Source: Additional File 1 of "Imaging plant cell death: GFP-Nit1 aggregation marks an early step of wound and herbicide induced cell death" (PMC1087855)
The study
The authors wound Arabidopsis seedlings, or treat them with herbicides, and use confocal time-lapse imaging of GFP-tagged markers to follow what happens inside living cells. One marker, GFP-Nit1, is the full-length enzyme nitrilase 1 fused to GFP; it came from an earlier screen of random GFP fusions.

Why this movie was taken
It is part of the basic description of how GFP-Nit1 behaves after mechanical wounding. A root expressing GFP-Nit1 from the 35S promoter was punctured above the root meristem with a syringe tip, quickly aligned on the microscope (about 45-60 s delay), and filmed. There is one greyscale panel; brightness is GFP-Nit1 fluorescence. Each frame is a single focal plane, 4 s apart, for about 8 min. The wound itself is out of the focal plane; the caption says its position is visible as the dark area of separated cells in the center of the root tip. No clock or scale bar is printed.

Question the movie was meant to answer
Does the distribution of GFP-Nit1 within cells change after a puncture wound and, if so, when and in which cells relative to the wound?

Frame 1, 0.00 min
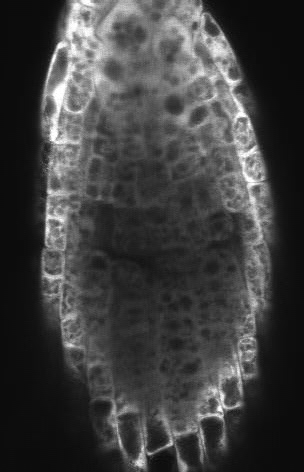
This is the growing tip of an Arabidopsis root, with the cap apex just out of view beyond the central cap cells that hold clusters of round dark bodies, probably columella. Small, dividing meristem cells fill the interior toward the shoot, and lateral root cap cells sheathe the flanks. Larger, vacuolate cells line the root's edge at the shootward end, where the root leaves the focal plane. Each cell carries GFP-Nit1, a fusion of nitrilase 1, an enzyme that hydrolyses nitriles to acids or amides; plant nitrilases are known to assemble into helical multi-subunit complexes (PMC6637149). The experiment asks whether puncture, which kills some cells and exposes neighbours to leaked contents and sudden pressure changes, alters where this enzyme sits.

About a minute after wounding, GFP-Nit1 still looks cytosolic. It spreads smoothly through the cytoplasm around dark vacuoles and, probably, nuclei, giving meristem cells a mottled, net-like look and confining signal in the vacuolate edge cells to a thin rim around one big vacuole. I see no clear bright puncta or filaments. The dark gap of separated cells across the mid-tip marks the wound, itself out of focus. The dim interior may reflect light lost through tissue or weaker 35S expression, so it need not mean lost protein. The cells beside the gap have not visibly redistributed the enzyme, giving a baseline, though not a truly unwounded one.

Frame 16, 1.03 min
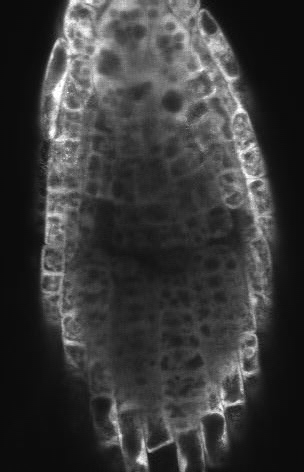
A few cells are beginning to gather GFP-Nit1 into small particles, the first sign that the enzyme's distribution is changing, about a minute and a half after puncture. Fine bright puncta emerge first, by about 0.6 min, in a flank cell on the tipward side of the gap, then within seconds around the dark oval compartment of a cell on the opposite side. By the end they also speckle an oval flank cell further tipward. The onset is staggered and patchy: many neighbours, including cells bordering the gap, and the tissue shootward of it still show smooth cytosolic signal.

The puncta build up while the cells' outlines and dark compartments stay recognisable, so this looks more like existing enzyme clustering than new synthesis, which would be slow, or gross cell collapse. Focus drifts slightly, but that would not readily turn smooth cytoplasm grainy in separate cells. Nitrilase 1's tendency to oligomerise may help it aggregate; altered pH, calcium or redox state in stressed or dying cells could be the trigger, but none is measured here.

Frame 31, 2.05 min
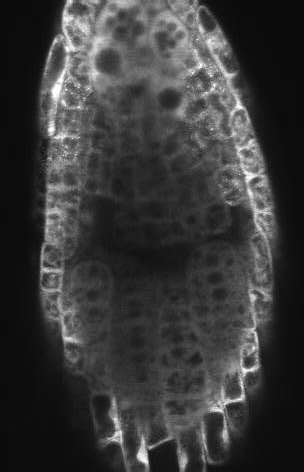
About three minutes after puncture, GFP-Nit1 is aggregating in more cells and further within those that had already started. In the first two responders on one flank, puncta steadily multiply and brighten. On the opposite flank, the smooth cytoplasm around dark compartments breaks into particles, which then appear in a cluster of neighbours toward the gap. An oval cell just tipward of the gap turns grainy by about 1.5-1.7 min and is clearly punctate by the end.

This gradual build-up within intact outlines supports clustering of pre-existing soluble enzyme. Cells respond individually: a smooth cell still separates the two punctate ones on the first flank, and the long outer cap cell and the tissue shootward of the gap show little change. Because the near-gap cell followed more distant ones, a simple wave from the visible gap does not fit. Damage out of plane, or differing cell sensitivity, could explain the order. Whether punctate cells are dying or merely stressed remains unknown.

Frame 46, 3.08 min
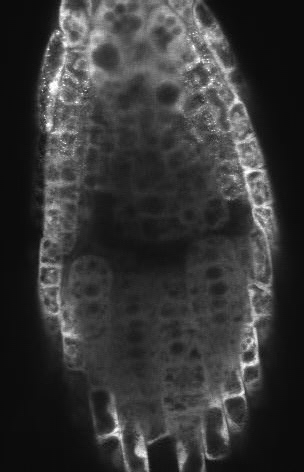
GFP-Nit1 clustering is now spreading into new cells on the tipward side of the gap. The clearest recruit is the long, vacuolate outermost cell on the first-responding flank, probably an older root cap cell. Its enzyme stays mostly smooth until about 2.6 min, then forms scattered bright puncta along its thin cytoplasm within roughly 20-30 s. On the opposite flank, puncta extend tipward along a narrow strip of cells beyond the original cluster. Early responders stay punctate, so the aggregates last for at least a minute or two rather than flickering on and off.

The long cell's late but abrupt onset suggests that each cell crosses its own threshold before soluble enzyme begins to assemble. The cell between the first two responders is at most slightly grainier. Tissue shootward of the gap remains largely smooth, so the response is one-sided in this plane, although a hidden wound edge cannot be located here. Dark vacuoles remain recognisable, so clustering precedes any obvious collapse.

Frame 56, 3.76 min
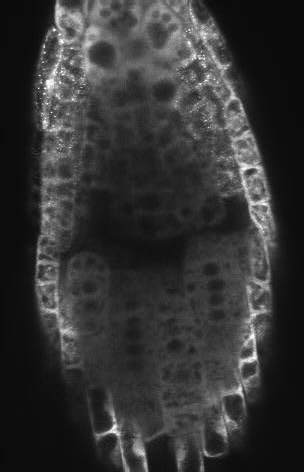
GFP-Nit1 clustering is now mainly consolidating in cells already recruited, with only a slow advance into their neighbours. The long outer cap cell keeps adding bright puncta along its thin peripheral cytoplasm, so its sudden onset is followed by slower build-up. The inner flank cells beside its tipward end also become more coarsely speckled. The holdout between the first two responders now carries scattered puncta over a still diffuse background, so it appears to be joining late and gradually. Differences in damage or in the amount of soluble enzyme could account for this.

On the opposite flank, the cluster stays punctate around its dark compartments. Aggregates thus persist there for well over a minute, arguing against a brief pulse. Tissue shootward of the gap still shows smooth, cytosolic enzyme, so the response remains regional. The meristem just tipward of the gap is now about a quarter dimmer than at the start while the tissue across the gap is not, so bleaching alone does not explain it; leakage of soluble enzyme or a tilting focal plane might. Cell outlines are retained, but that alone cannot show whether punctate cells will survive.

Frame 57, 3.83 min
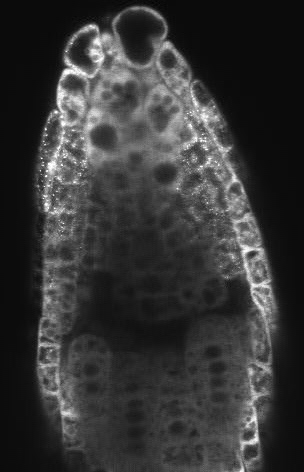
The cells show no clear new GFP-Nit1 redistribution in these 4 s. The root was repositioned, not displaced by growth, bringing its free end into view. The tapered end with rounded, loosely attached cells is almost certainly the cap, so the punctate flank cells are probably lateral root cap and adjacent tissue on the tip side of the wound.

Central cap cells, probably columella, keep smooth GFP-Nit1 around several round dark bodies, perhaps starch-filled amyloplasts that exclude the enzyme. A swollen terminal cell has a smooth cytoplasmic rim around its huge vacuole. An outer neighbour's rim is still nearly smooth, with at most a hint of beading, so clustering is barely beginning there. On the opposite flank, an outer cap cell already carries bright puncta in its middle while the rim at its tipward end is mostly smooth. Clustering thus reaches the outer cap but has hardly touched the cells around the apex. The most apical cells were out of view, so their earlier state is unknown.

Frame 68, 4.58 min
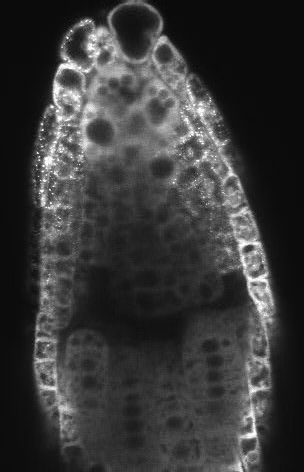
GFP-Nit1 clustering is intensifying in the outer root cap, while the central cap still holds the enzyme in soluble form. The cell beside the swollen terminal cell turns its nearly smooth rim into a row of distinct puncta over about 45 s. On the opposite flank, an outer cap cell already punctate in its middle also becomes beaded along its thin cytoplasmic rim. Their large vacuoles remain dark and sharply bounded, so I see no sign that vacuole rupture is needed for this clustering.

Sensitivity differs sharply between neighbours. The oval cell just shootward of the beaded cell, the swollen terminal cell and the probable columella cells stay largely smooth. Distance from the visible gap therefore does not predict response. Cell age, local handling damage or an out-of-plane injury might, but these remain guesses.

Earlier responders keep their puncta, and cells shootward of the gap show no clear conversion. The aggregates are thus persistent, and the response in this plane remains concentrated in tipward flank tissue.

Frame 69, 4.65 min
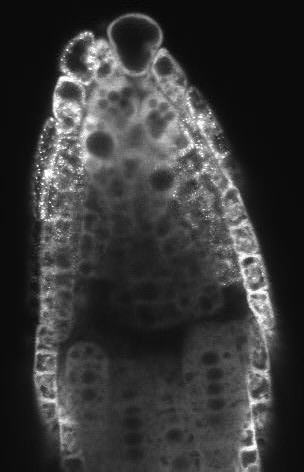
The cells show no new GFP-Nit1 redistribution over these 4 s. The whole root shifts rigidly, shootward and tipward tissue together and the gap no wider, so this is stage or sample movement rather than growth or the wound opening.

The same flank cells on the tip side of the gap remain punctate. The oval cap cell next to the beaded one, the swollen terminal cell and the probable columella cells still hold smooth, soluble enzyme around sharply bounded dark compartments. Conversion of a whole cell therefore takes longer than one frame interval, consistent with the tens of seconds seen earlier. That pace suits progressive assembly of existing enzyme, though the trigger remains unknown.

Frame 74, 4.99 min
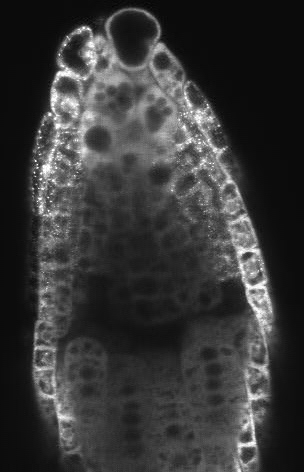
GFP-Nit1 distribution is essentially holding steady over these 20 s, with no cell clearly converting from smooth to punctate. On the flank opposite the first responders, puncta outline the dark compartments of the inner cap cells more crisply, but the focal plane shifts slightly, so I would not count this as new clustering.

The steadiest feature is a sharp boundary. Flank cells, probably lateral root cap, keep their aggregates right beside probable columella cells whose enzyme stays smooth. If a trigger were diffusing freely through the tissue, the columella edge should probably have begun to turn grainy, so differences in cell sensitivity or damage seem more likely. The largest single dark spheres in the central cap could be nuclei or vacuoles rather than amyloplasts; nuclei might exclude GFP-Nit1 if it is in large complexes. The swollen terminal cell remains smooth and intact, and tissue shootward of the gap stays unconverted.

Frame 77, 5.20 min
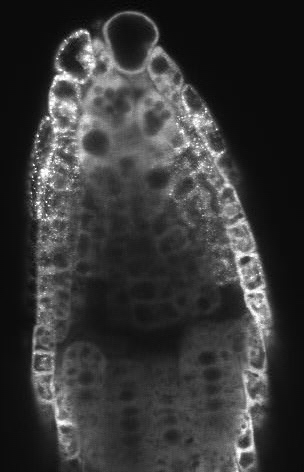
GFP-Nit1 distribution is close to a plateau over these 12 s: no cell clearly converts, and the slight sharpening of some inner cell outlines fits a small focal shift. The flank cells keep their puncta, while the probable columella cells still hold smooth enzyme around intact dark compartments. A few specks at the columella's edge, on the flank opposite the first responders, vary between frames and are too weak to count as spread.

On that same flank, fine puncta in the inner tissue run down to the tipward edge of the gap, through the near-gap cell that had already turned punctate by about 2 min. The outer cells beside them stay largely diffuse, as does tissue across the gap. Clustering therefore does occur next to the wound, but on one side and in selected cells. That favours local damage or cell-specific sensitivity over a signal spreading equally in all directions, though an out-of-plane injury could bias the pattern.

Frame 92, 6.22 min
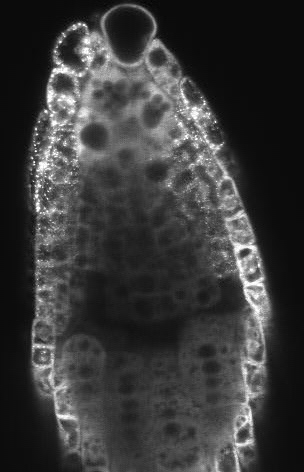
GFP-Nit1 clustering resumes a slow spread over this minute, so the plateau I described was only a lull. In the outer cap, the small cell wedged between the beaded cell and the swollen terminal cell gradually turns grainy and carries a few distinct puncta by the end. The oval cell shootward of the beaded cell, an earlier holdout, also becomes more coarsely speckled, especially along its rim. On the same flank, fine puncta strengthen in the cells toward the gap, including a thin line of them along the outermost surface. This local filling-in suggests that neighbours cross a threshold late, rather than being permanently resistant.

The swollen terminal cell and probable columella cells still hold smooth enzyme, even where they touch punctate cells. The columella's round dark bodies shift slightly, which could be organelle movement or a small focal change. Opposite, the outer cells beside the gap remain largely diffuse. Tissue shootward of the gap shows more dark compartments but no convincing bright puncta, probably because the focal plane moved.

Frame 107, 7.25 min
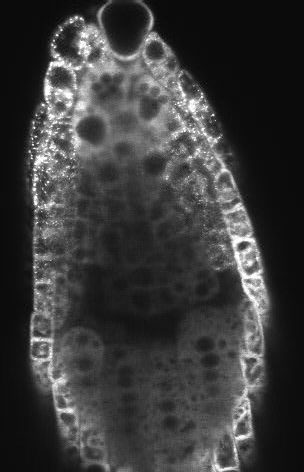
GFP-Nit1 is now mostly held in the aggregates already formed, but late-joining cells keep adding to theirs. The small cell wedged beside the swollen terminal cell gains clearer puncta, and the oval cell shootward of the beaded cell has a more distinctly punctate rim while its vacuole stays dark and bounded. On the same flank, outer cells toward the gap grow more speckled, so recruitment is creeping shootward there. On the opposite flank, the small cap cell beside the swollen terminal cell becomes slightly grainier around its intact vacuole, a tentative sign of late recruitment.

The probable columella cells still keep soluble enzyme about eight minutes after puncture, despite long contact with punctate neighbours. Their small round dark bodies gradually separate and rearrange beside larger compartments. Organelle movement in living cytoplasm could explain this, but so could a slow focal drift, so it does not prove viability.

Early responders show no return to smooth signal, so aggregation is sustained over minutes. Tissue across the gap still shows no convincing puncta, and the response remains concentrated in the tipward flanks.

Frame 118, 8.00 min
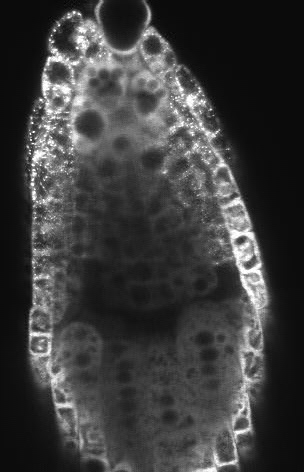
GFP-Nit1 stays aggregated in the flank cells, and recruitment creeps on over these 45 s, nearly nine minutes after puncture. On the first-responding flank, outer cells down toward the gap become still more speckled, and a few fine puncta appear in tissue between the apical small cell and the columella. The opposite small cap cell beside the swollen terminal cell gains a slightly grainier rim around its intact vacuole. The probable columella cells otherwise keep smooth, soluble enzyme around small round bodies that shift only slightly and large compartments that hold their shape.

This movie therefore shows that wounding is followed by a change in enzyme distribution. It begins within about two minutes, proceeds cell by cell, and persists without visible reversal. Most responders lie in the tipward flanks, while outer cells beside the gap on the opposite flank and tissue across it remain largely diffuse. Assembly of existing enzyme in stressed or damaged cells is the likeliest explanation, but without an unwounded control, a death marker or the hidden wound edge, neither the trigger nor the cells' fate is settled.

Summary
GFP-Nit1 starts as a mainly soluble enzyme in the cytoplasm, spread smoothly around vacuoles and probable nuclei (0.00 min, about a minute after puncture). From about 0.6 min a few flank cells on the tip side of the gap, probably lateral root cap, gather it into puncta. More cells convert by 3.08 min, including a long outer cap cell whose first puncta appear abruptly near 2.7 min and then multiply over about two minutes. After the root is repositioned (3.83 min), the cap apex comes into view; an apical cap cell there beads its nearly smooth rim by 4.58 min. Recruitment then slows near 5 min and resumes weakly. By 8.00 min puncta on the first-responding side extend through outer cells toward the gap. Early responders do not visibly revert, and their vacuoles stay dark and bounded. Most probable columella cells, the swollen terminal cell and tissue shootward of the gap stay largely smooth. The meristem just tipward of the gap also dims by about a quarter in the first 4 min, from leakage or focal change. Clustering of existing enzyme explains the puncta better than new synthesis, perhaps aided by the helical complexes plant nitrilases form (PMC6637149). The trigger is unknown.

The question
Yes, GFP-Nit1's distribution changes after puncture, from diffuse cytoplasm to puncta that persist through the movie. The change and its timing are clear for cells in view throughout: smooth at 0.00 min, first puncta by about 0.6 min (roughly a minute and a half after wounding), obvious at 3.08 min, stronger at 4.58 and 8.00 min. Where it happens relative to the wound is answered only partly. Responders lie mostly in tipward flank tissue. Inner cells at the gap's edge on one flank convert by about 2 min, and outer cells near the gap on the other become speckled only after 5 min. Outer cells beside the gap on the flank opposite the first responders and tissue across it show no convincing puncta. The wound is out of focus, the apex was initially out of view, and no unwounded control is shown, so wound dependence and true distance remain uncertain.

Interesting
1. Probable columella cells keep soluble enzyme beside punctate flank cells (4.58-8.00 min). They may be less sensitive or less damaged. I am confident of the contrast, less so of cell identity. Cell-type markers, z-stacks and laser wounds at set positions would test this.

2. Cells convert at different times, out of order with distance from the visible gap, and the long cap cell starts abruptly. This suggests cell-specific thresholds; I am moderately sure, since hidden damage could mimic it. Laser wounding of Arabidopsis roots is known to set off immediate, localised calcium waves (PMC12187931), and nitrilase 1 is reported to be S-glutathionylated under stress (PMC5258727), so calcium and redox are plausible triggers. Imaging their sensors alongside GFP-Nit1 would show whether a signal precedes each switch, and comparing onset with starting brightness would test enzyme concentration.

3. Puncta form while vacuoles still look intact, so clustering may precede vacuole rupture or occur in cells that survive. In a companion movie of another wounded root, most puncta dissolve back to smooth cytoplasm over tens of minutes, first in cells farther from the wound, so clustering alone need not mean death. Eight minutes is too short to tell which path these cells take. Propidium iodide, a tonoplast marker and longer imaging could settle it, while free GFP and native-promoter Nit1 would test for a fusion or overexpression artefact.

